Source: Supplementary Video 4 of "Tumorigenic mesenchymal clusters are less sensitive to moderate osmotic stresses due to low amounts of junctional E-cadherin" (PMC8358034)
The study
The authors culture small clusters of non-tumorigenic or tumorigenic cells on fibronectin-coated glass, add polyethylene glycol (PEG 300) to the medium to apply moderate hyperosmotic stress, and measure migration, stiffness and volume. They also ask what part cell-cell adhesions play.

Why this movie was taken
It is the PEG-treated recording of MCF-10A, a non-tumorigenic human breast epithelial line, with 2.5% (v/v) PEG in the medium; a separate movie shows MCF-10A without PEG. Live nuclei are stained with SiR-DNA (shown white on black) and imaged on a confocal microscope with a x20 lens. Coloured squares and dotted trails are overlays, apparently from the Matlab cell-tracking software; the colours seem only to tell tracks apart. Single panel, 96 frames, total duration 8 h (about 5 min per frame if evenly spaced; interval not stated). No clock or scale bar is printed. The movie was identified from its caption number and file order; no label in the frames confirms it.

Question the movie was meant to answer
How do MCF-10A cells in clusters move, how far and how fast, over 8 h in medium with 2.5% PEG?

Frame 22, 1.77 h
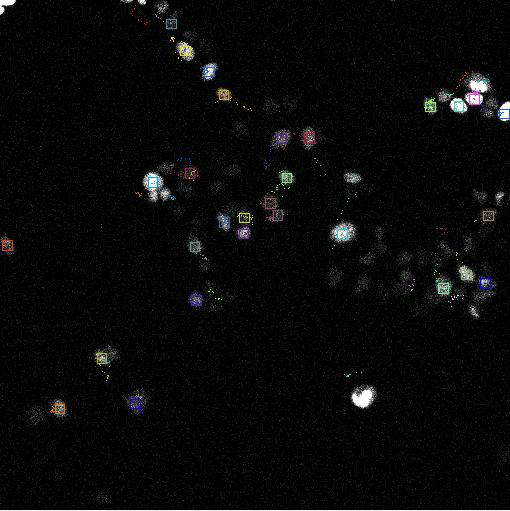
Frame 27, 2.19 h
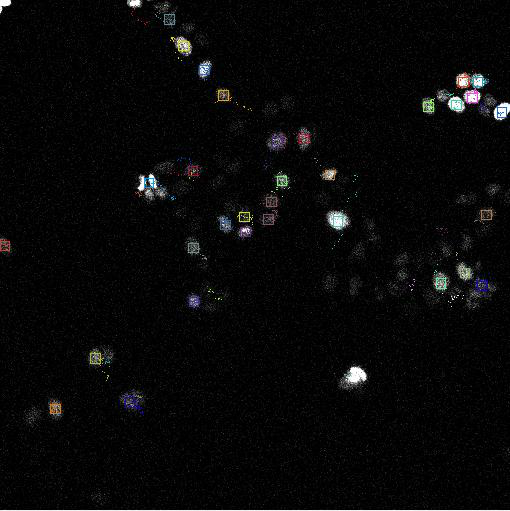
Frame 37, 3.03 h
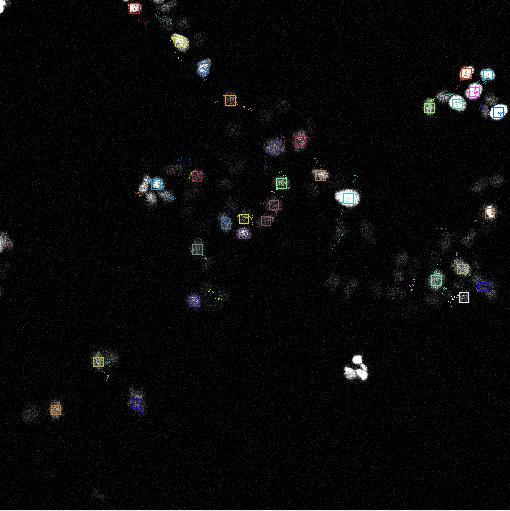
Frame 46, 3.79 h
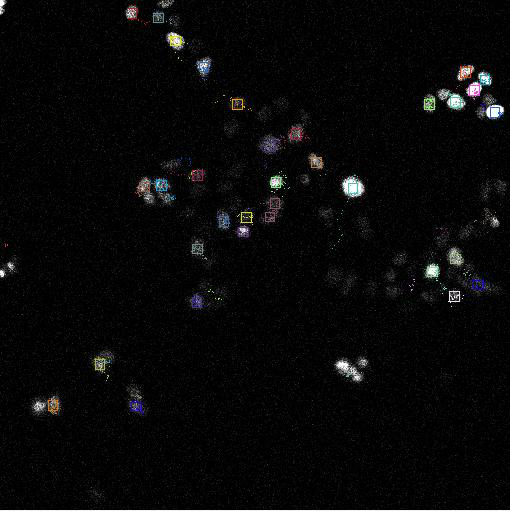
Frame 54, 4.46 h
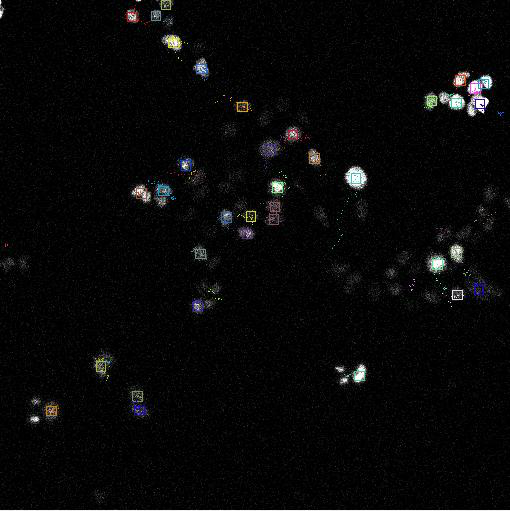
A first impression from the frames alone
A two-nucleus body pools its chromatin, resolves into three masses, then repeatedly splits and re-coalesces. Seen: two sharply bounded nuclei lose their outlines together in one step, merge within a single haze, and become three linked bodies by 3.03 h. At 4.21 h one of these splits again while two others coalesce, and they regroup and part until 8 h without forming clear smooth nuclei. Known: binucleate cells can carry extra centrosomes and divide on a tripolar spindle; apoptosis can also fragment chromatin. Inference: a tripolar division with failed cytokinesis could leave one cell with several motile micronuclei. Five hours of persistence without obvious dispersal is not typical of simple apoptosis, but does not exclude it.

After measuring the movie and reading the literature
Two-nucleus cell fails at a three-way division
One lone cell with two nuclei appears to enter cell division, pools its DNA, then slowly pulls it into three unequal clumps that become about four small bodies staying close together; whether the cell survived, or ever pinched in two, cannot be seen.

What cannot be tested comes first. The movie shows DNA in one plane, so it cannot say whether the membrane divided, how many spindle poles there were, or whether the cell died. The case is one cell.

What is seen is real. Two bright nuclei sit side by side for about 80 minutes. Between frames 17 and 18 a haze fills one rounded outline around both; the outline grows from about 460-500 to 561 px and the haze from 15-22 to 35 grey levels. No field-wide jump occurs.

The same field supplies four ordinary mitoses as controls. The two measured gain a haze of similar strength in one frame (14 to 37 and 21 to 47). The pair is therefore best read as one binucleate cell entering mitosis. Two separate neighbours also gained haze in the same frame, so synchronous entry alone does not prove one cell; the single shared outline is the stronger point.

The controls took about 6-10 frames from haze to anaphase. The candidate took about 14-19 frames to reach a V shape and three linked masses, longer than four of four. At frame 47 three unequal bodies are separate; at frame 51 the left one becomes two with stain conserved (20.6k against 21.2k). That balance then fails, falling to 13.4k by frame 53, and my body count failed its own control. Repeated splitting and fusion are not shown; about four bodies overlapping in projection would look the same.

A three-way exit with bodies staying together is the leading reading (about 45%). Death during or after the faulty mitosis is close (about 33%). Against the first stand the absence of a plate, haze lobes, no smooth nuclei, and bodies that stay bright where control daughters dim. Against the second stands the lack of net shrinkage.

The full sequence was not found in five other movies (four distinct). Bright regrouping bodies occur in three of three other MCF-10A movies, one of them without PEG. The other early mitoses in this PEG field looked ordinary, so a PEG cause has no support here.

All five source figures were opened, including both that plot this experiment; none reports the event, nor does the text read. Multipolar division of multinucleate cells whose daughters fuse again is already filmed (also), and SiR-DNA can itself disturb division. This is one known kind of division error of unknown cause: low interest.

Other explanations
1. Faulty mitosis ending in death (mitotic catastrophe): about 33%. For: haze lobes at 26-31, bright bodies, small fragments of 43-61 px at 52-58, and one isolated bright body in no-PEG Video 3 that breaks up late. Against: no net shrinkage at frame 47; little stain lost over 4 h. No death marker.
2. Apoptosis with no mitosis: about 7%. Against: the early haze and rounding match 2 of 2 measured control mitoses. For: isolated, unusually bright cell; a leaky dying nucleus could also give haze.
3. Two adjacent cells overlapping, entering mitosis together: about 12%. For: no membrane label; two neighbouring controls (A, B) gain haze in the same frame 3, so synchronous entry of separate neighbours does happen here. Against: those two keep separate haze outlines, whereas the candidate shows one.
4. Three-way division completed into small cells that stay in contact: inside the 45% above; not separable from failed cytokinesis.
5. Artefact: about 3%.
Cause (PEG, SiR-DNA with laser light, or spontaneous error): untested; one cell cannot tell.

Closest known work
Nearest: PMC4891019 (opened, passages). Time-lapse of chrysotile-treated RPE-1 and LC-HK2 cells: bi- or multinucleate cells enter multipolar mitosis and daughters often fuse again into bi- or multinucleate cells; one RPE-1 telophase made three cells, two of which fused. Same: the proposed sequence. Differs: fibre treatment, cell lines, cell outlines visible.
PMC5355243 (opened, passages): a binucleate HBEC cell divides three ways; incomplete multipolar mitoses yield binucleate cells. Differs: asbestos, FISH.
PMC3208627 (opened, passages): 86-92% of cytochalasin-made binucleate HCT116, H1299, HeLa and N/TERT-1 cells enter mitosis; p53 defects raise multipolar division.
PMC10509460 (opened, two passages; abstract): SiR-DNA gives dose-, time- and light-dependent anaphase bridges that obstruct cytokinesis, with bipolar spindles. Possible dye contribution.
PMC5962532 and PMC6721694: abstracts only.
Left as new: only that one such event was caught in MCF-10A under PEG; no search hit reported that, but no mechanism is new.

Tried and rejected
Counting bodies by Gaussian fit and BIC: failed its control. Persistent brightness as proof of death or survival: rejected, since a large bright cell in the same field and bodies in control and EGTA movies also stay bright. A possible second case at the left cluster: in an uncropped view two bodies come together at frames 12-14, a round hazy body lasts to 23 and two bright bodies appear at 24, without a clear plate; ambiguous, ends in two not three, so not counted. A late right-hand mitosis: its track merged with neighbours, not used for timing. Focus or splice artefact: rejected.

